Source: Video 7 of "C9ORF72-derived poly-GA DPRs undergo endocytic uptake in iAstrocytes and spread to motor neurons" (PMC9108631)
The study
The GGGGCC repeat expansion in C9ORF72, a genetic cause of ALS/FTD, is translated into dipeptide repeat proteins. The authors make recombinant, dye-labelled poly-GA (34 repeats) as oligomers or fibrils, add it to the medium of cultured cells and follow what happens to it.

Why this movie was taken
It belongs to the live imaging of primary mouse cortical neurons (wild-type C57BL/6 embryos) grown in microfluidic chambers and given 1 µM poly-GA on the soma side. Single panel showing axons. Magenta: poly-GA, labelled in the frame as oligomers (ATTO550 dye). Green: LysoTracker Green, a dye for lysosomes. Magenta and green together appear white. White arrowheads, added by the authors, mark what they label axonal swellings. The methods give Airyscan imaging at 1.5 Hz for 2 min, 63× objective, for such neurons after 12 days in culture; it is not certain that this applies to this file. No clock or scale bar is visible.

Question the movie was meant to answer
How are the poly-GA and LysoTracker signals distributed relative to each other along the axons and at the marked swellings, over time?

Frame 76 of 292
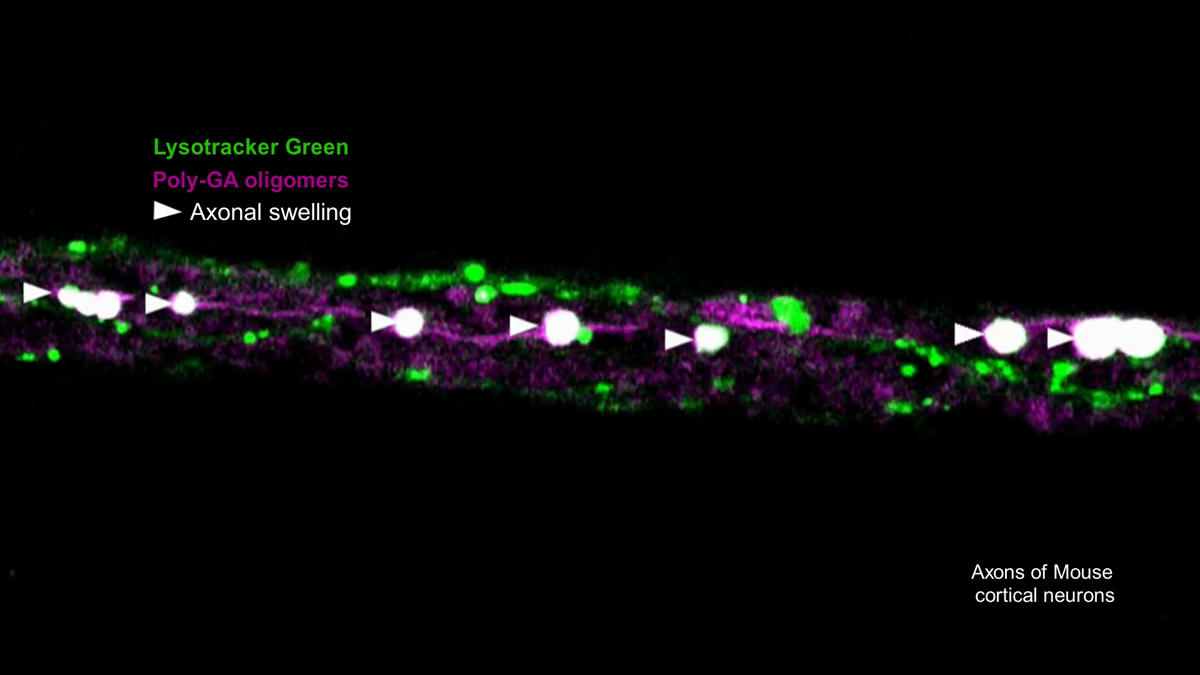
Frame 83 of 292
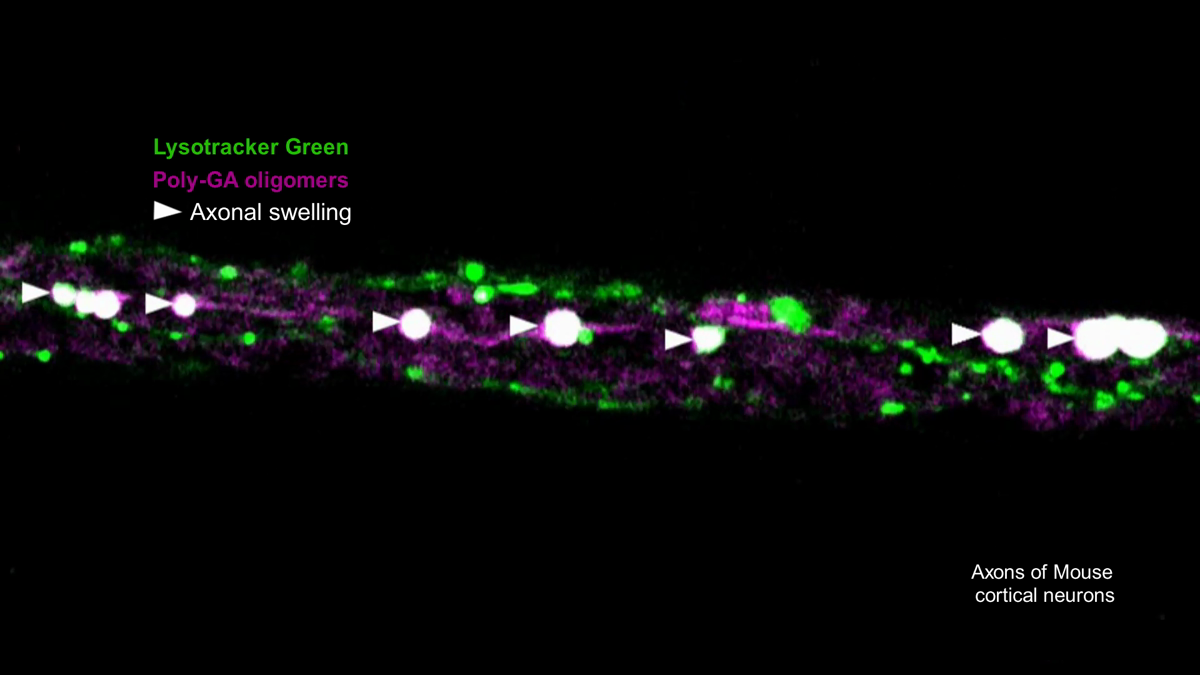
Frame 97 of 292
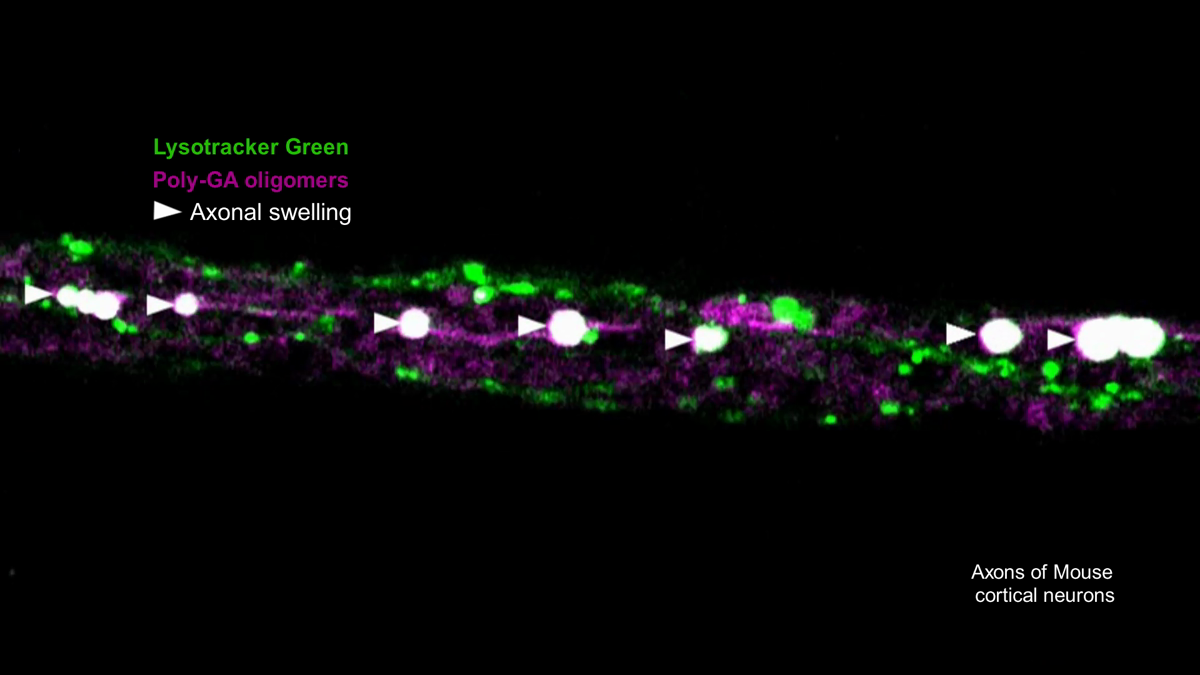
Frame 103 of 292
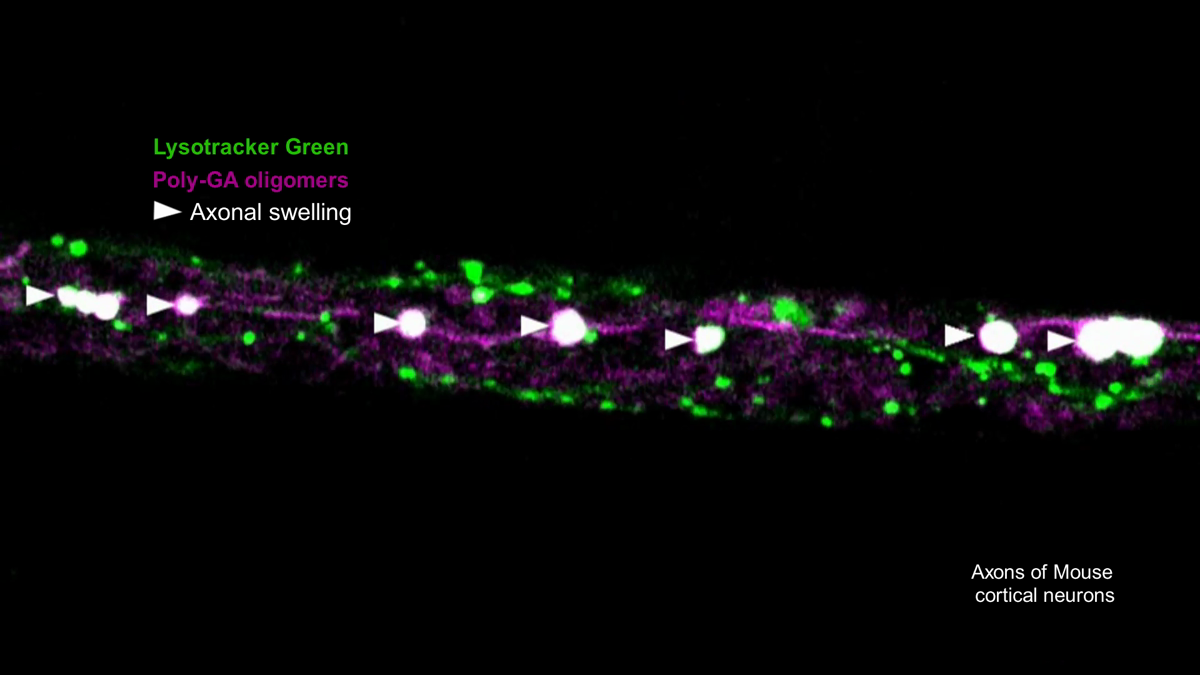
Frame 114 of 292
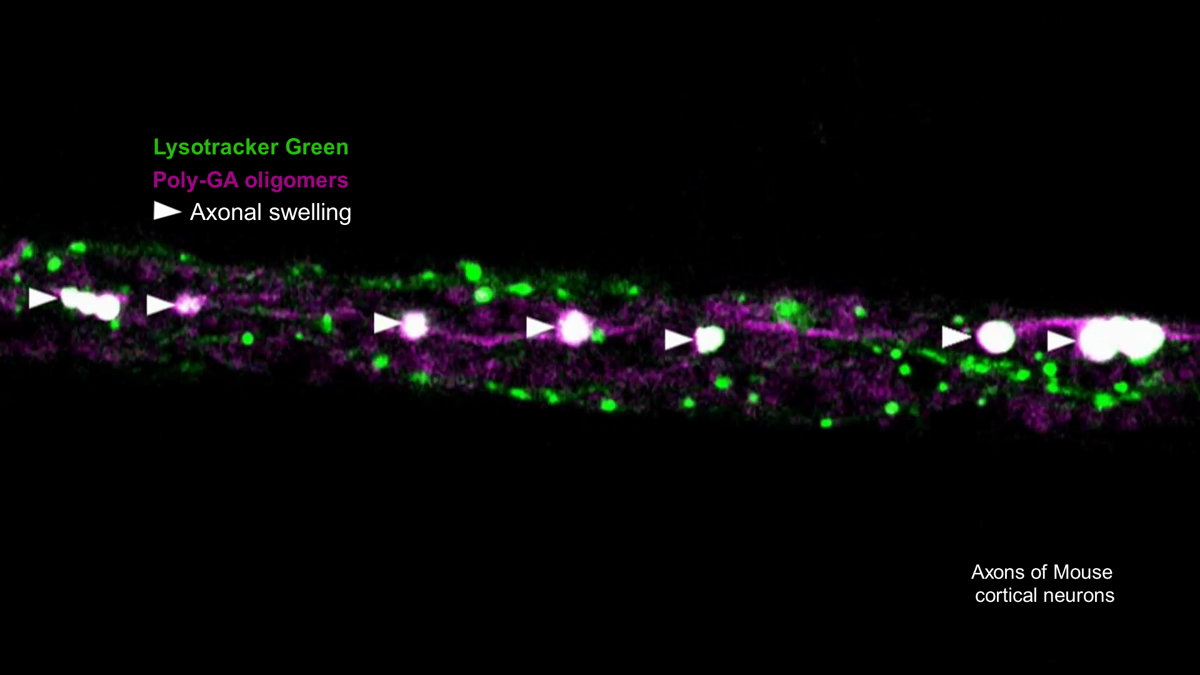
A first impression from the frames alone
Peptide-bearing acidic organelles may recur on one track, as if one axon in the bundle carries loaded cargo. Seen: small pale puncta (LysoTracker plus poly-GA) appear repeatedly on the same lower-edge path. One is beneath the sixth swelling around frames 71-76, another around frames 83-88, and one runs in and parks there (frames 98-101) and keeps both signals to frame 146. A pale punctum also shows further along the same edge near frame 137. Equally bright acidic organelles on neighbouring tracks show almost no poly-GA. Inference: peptide may not be spread at random among acidic organelles but sorted by axon, so the parent neuron's uptake would decide which axon carries loaded organelles. That differs from a uniform small fraction of loaded organelles. Only the parked organelle is secure; the others are judged from small images.

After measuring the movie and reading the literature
Do loaded acidic organelles favour one axon track?
One small acidic organelle carrying poly-GA peptide stops near the edge of the axon bundle, but two of the other sightings were one organelle moving back and forth and similar loaded spots lie elsewhere; three passages along the lowest edge look more peptide-rich than most, a hint this movie cannot settle.

Whether one axon carries the loaded cargo cannot be tested here: axons are not individually labelled, there is no untreated control, and the file plays the same 146 frames twice. Loading by image track could be measured.

The secure part is one organelle. A small LysoTracker-positive punctum runs leftward in frames 97-101, stops at (982,400) and keeps a magenta signal to frame 146. Its magenta contrast is 73±2 grey levels, where the site had almost none before it arrived; a static pure-green spot under simulated compression gave at most 31. So it most likely carries labelled peptide, with autofluorescence not excluded.

The claimed recurrence shrinks. Frames 71-76 and 83-88 show one organelle shuttling out of and back into a green cluster, with modest magenta. The frame-137 organelle is clearly magenta but runs about 2 µm below the parked organelle's entry path. Nor are other tracks empty: after fragments are merged, 2 of 7 organelles in the claimed lane and 6 of 58 outside exceed ratio 0.25 (p=0.20), and size-matched ranks do not differ (p=0.30). Five of the seven in the lane are at 0.10-0.21.

One result goes the other way. On the lowest edge, used by the frame-137 organelle but not by the others, 3 of 3 passages (frames 31-36, 117-120, 136-143) have ratios of about 0.28-0.34, against 1 of 20 passages above 0.27 elsewhere (p=0.009). Matching for size, brightness and background leaves 0.34 against 0.21, and this is the highest of 121 windows. It was found after looking, rests on three passages that may be fewer organelles, and two of them are tiny spots whose magenta lies near the range that compression can produce; some frames look simply green. It is a hint of unequal loading between paths, nothing more.

The best reading is a scattered minority of loaded acidic organelles, about 60% likely, with loading by axon at about 20%. The source paper already separates peptide-positive from peptide-negative axonal lysosomes (Fig 5B,C) and describes heterogeneous uptake between cells, but I found no analysis by track in the text, Figs 5, S6 and S7, or the review history. Partial loading is published for alpha-synuclein and amyloid-beta (PMC9118757). Video 8 shows mixed puncta but no tracks.

Raw unsaturated two-channel kymographs, an untreated control and sparse membrane labelling would decide it.

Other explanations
(a) Loading differs by axon, with the lowest-edge axon richer. For: 3 of 3 passages there, p=0.009, top of 121 windows; cell-to-cell uptake is heterogeneous in the authors' reply. Against: chosen after looking; 3 passages, possibly of fewer organelles (one leaves to the right at f36 and others enter from the right at f116 and f136); two of the three are weak and tiny; the parked organelle came in on another path; loaded puncta occur elsewhere. About 0.2.
(b) Display or codec artefact making small fast spots pale. For: size trend, >15 px steps paler (0.13 v 0.07), frames 34-36 look green. Against: parked dR 73 and f137 dR 86 exceed the simulated maximum 31; other fast passages of 17-40 px per frame read 0.07-0.19. It may well explain the f31-36 and f117-120 spots; as the main story about 0.12.
(c) Autofluorescent lysosomes or green bleed-through. Uniform bleed is excluded by green controls near 0; autofluorescence is not, for lack of an untreated movie. About 0.05.
(d) Clear organelles crossing stationary poly-GA. Excluded for the parked organelle, since the site was dark before arrival, and unlikely for f137, whose magenta moves with it. About 0.03.

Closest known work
Nearest: PMC9108631 (source, opened): same data, loaded and unloaded axonal lysosomes as two populations. What is left as new is only the question whether loading clusters by track, which this movie does not settle.
PMC9118757 (passages opened): in mouse cortical neurons only a fraction of moving assemblies travel with lysosomes (alpha-synuclein about 4% to 12-14%, amyloid-beta fibrils about 41-51%). Same kind of event, other proteins, no sorting by axon in the passages read.
PMC4789229 (passages opened): exogenous fibrils transported both ways in microfluidic cortical axons, part overlapping Rab7/Lamp1; amounts, not tracks.
PMC7207170 (passages opened): expressed GFP-poly-GA aggregates move in neurites; not uptake.
PMC5412769 (search opening only): poly-GA transmission between cells.

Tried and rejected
A small pale punctum just beneath the swellings (y about 355, f100-115) is a different object from the parked one. Automatic trace E jumped to a neighbour at f99; traces G and H snapped to a green band at y 408 in a check and were replaced by detections from a check. Counting trajectories double-counted fragments, so they were merged into 65 organelles. My first reading, no track effect anywhere, was weakened by the passage test and is now stated only for the claimed lane. Pooling lower-right lanes gave p=0.096. Moving-spot video-codec null not runnable. Video 8 row tallies uninformative.

